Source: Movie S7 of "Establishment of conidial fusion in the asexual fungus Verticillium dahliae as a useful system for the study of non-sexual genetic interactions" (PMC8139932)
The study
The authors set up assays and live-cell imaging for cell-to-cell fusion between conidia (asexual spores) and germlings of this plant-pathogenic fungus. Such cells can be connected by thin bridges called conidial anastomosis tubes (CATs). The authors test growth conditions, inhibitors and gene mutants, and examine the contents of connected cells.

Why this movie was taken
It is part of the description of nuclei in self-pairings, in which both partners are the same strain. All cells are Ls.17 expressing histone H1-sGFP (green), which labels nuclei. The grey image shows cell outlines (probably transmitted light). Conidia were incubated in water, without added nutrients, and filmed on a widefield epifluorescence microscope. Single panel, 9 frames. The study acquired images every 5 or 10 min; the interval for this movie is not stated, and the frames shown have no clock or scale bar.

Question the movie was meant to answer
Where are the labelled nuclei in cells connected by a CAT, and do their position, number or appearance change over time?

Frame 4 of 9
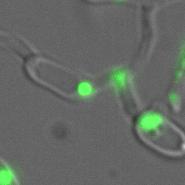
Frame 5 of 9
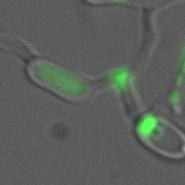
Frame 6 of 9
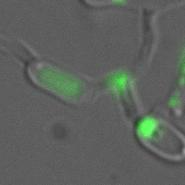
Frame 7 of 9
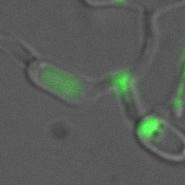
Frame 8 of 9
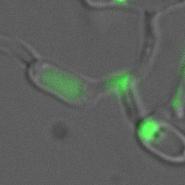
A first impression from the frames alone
A compact nucleus is replaced within one interval by histone that fills most of the cell but is then retained. Seen: the left nucleus is compact and bright in frame 4. In frame 5 it is gone, and diffuse H1-sGFP occupies most of the conidium. The haze ends short of both poles, is not detectable in either attached tube, and does not fade noticeably through frame 9. The cell outline stays intact and no nucleus re-forms. Known: chromatin-bound histone stays compact through mitosis, and fungal vacuoles can receive nuclear material by autophagy. Inference: the nucleus opened quickly into a bounded space, probably a large vacuole already present, and later clearance is much slower than release. This two-step kinetics (fast release, slow or no loss) is the unusual part, because stepwise autophagic digestion might be expected to show a gradually fading compact body. Alternative: the histone is in cytosol that has been plugged off from the tubes and excluded from the poles by organelles.

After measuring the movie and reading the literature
A fused spore's old nucleus empties into its vacuole
In one joined spore of this movie, the original nucleus vanished within about ten minutes and its labelled histone glow spread through a bounded space, probably the vacuole, and stayed for 40 minutes; a second movie of the paper shows the same, and it matches nucleus-eating autophagy already described in this species.

The test that would prove the mechanism, a vacuole or Atg8 marker in this cell, cannot be run on this movie. What follows is a seen event with an inferred cause.

When Verticillium dahliae conidia fuse, a second nucleus may move through the bridge, and one nucleus is then destroyed. In movie S7 the left cell's own nucleus is compact in frame 4. One frame later, ten minutes by Fig. 4c, it is gone and a haze of 926 pixels fills most of the cell. The haze is not detectable in the adjoining tube segments and does not fade over 40 minutes: 33,977 at first, 34,919 at the end. Other nuclei stay compact in the same frames, so drift or focus does not explain it, although frames 4 and 5 do differ in brightness.

Movie S6 shows the same switch with a red histone, beside a surviving nucleus. That makes 2 events in 2 of 6 nuclear and cytoplasmic movies examined, the main one included; no transition was seen in frames viewed of S2, S3 and S4.

Several measurements limit the account. The gap at the cell ends is small in frame 5 and widens later, so the cytosol rival keeps about 11%. Nuclear signal fell before release, and saturation prevents a conservation test. The nucleus shrank before release in S7 (520 to 383 pixels), but the nuclear mass in S6 did not. I do not claim compaction as a step.

The best reading is autophagy of a whole nucleus, opened inside a large vacuole already present. The nearest paper I opened, from the same group, shows Atg8 rings engulfing degrading nuclei in V. dahliae self-fusions, and extra nuclei in atg1 and atg8 mutants. In Aspergillus oryzae the ring vanishes and labelled histone then disperses through the vacuole. An abrupt switch is therefore the documented course, not a surprise. The lasting glow probably reports a tag that resists vacuolar enzymes (general knowledge, untested here).

The source paper shows frame 5 with an arrow and calls it degradation, possibly by autophagy. What is left as new is small: the time limit on release and the lack of fading, in two cells. A faint halo in S6 before release is too confounded to claim. Supplements 3 and 4 were not opened. A vacuole membrane marker filmed every 10-30 seconds would settle what remains.

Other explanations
1) Histone loose in cytosol, plugged off from tubes: about 11%. For: no signal in tubes; in frame 5 the haze nearly reaches both ends. Against: the gap widens later, and in S6 the haze occupies the elongated middle beside a surviving nucleus. Cytoplasmic GFP in S5 fills tubes and cell ends, though in living cells.
2) Death of the compartment with vacuole rupture: about 2%. For: no nucleus returns in five frames. Against: bounded haze, outline persists, S6 keeps a compact neighbour.
3) Mitosis, focus change or floating cell: <2%. For: frames 4-5 change in brightness/focus. Against: other nuclei remain compact, no nucleus re-forms, haze stays in this cell for five frames.
4) Apparent stability from display scaling: does not affect the switch; right nucleus changed 48.0k to 44.9k, but it is saturated, so slow fading of several per cent cannot be excluded.

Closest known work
Nearest: PMC8385987 (opened in part), same group and species. Same: selective loss of the resident nucleus after CAT fusion, including in Ls.17 H1-sGFP self-pairings; Atg8 structures engulf the nucleus; atg1/atg8 mutants keep extra nuclei. Left over: release and retention were not quantified in passages read.
PMC3004950 (opened), A. oryzae: ring around nucleus vanishes, then H2B-mDsRed disperses through the vacuole; without atg15 nuclei look shrunk and never disperse. Differs: basal cells, no fusion. PMC11335778 (opened): whole nuclei reach the vacuole lumen; ypt7 and atg15 needed. PMC3271119 (opened): nuclear fluorescence disappears after incompatible hyphal fusion, with cell death; differs. Ruiz-Roldan 2010 and Corral-Ramos 2015 are cited by the source but not opened.

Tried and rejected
Fading after release: slope zero or slightly upward. Compaction as a general step: 1 of 2 events, not kept. Haze before release in S7: 0.0 in frames 1-4, limited by clipping. Leak before release in S6: halo grew, but overlapping, moving nuclei make it unsafe. Exact conservation of histone: not testable, nuclei saturated. Drift, splice or focus as cause: rejected.

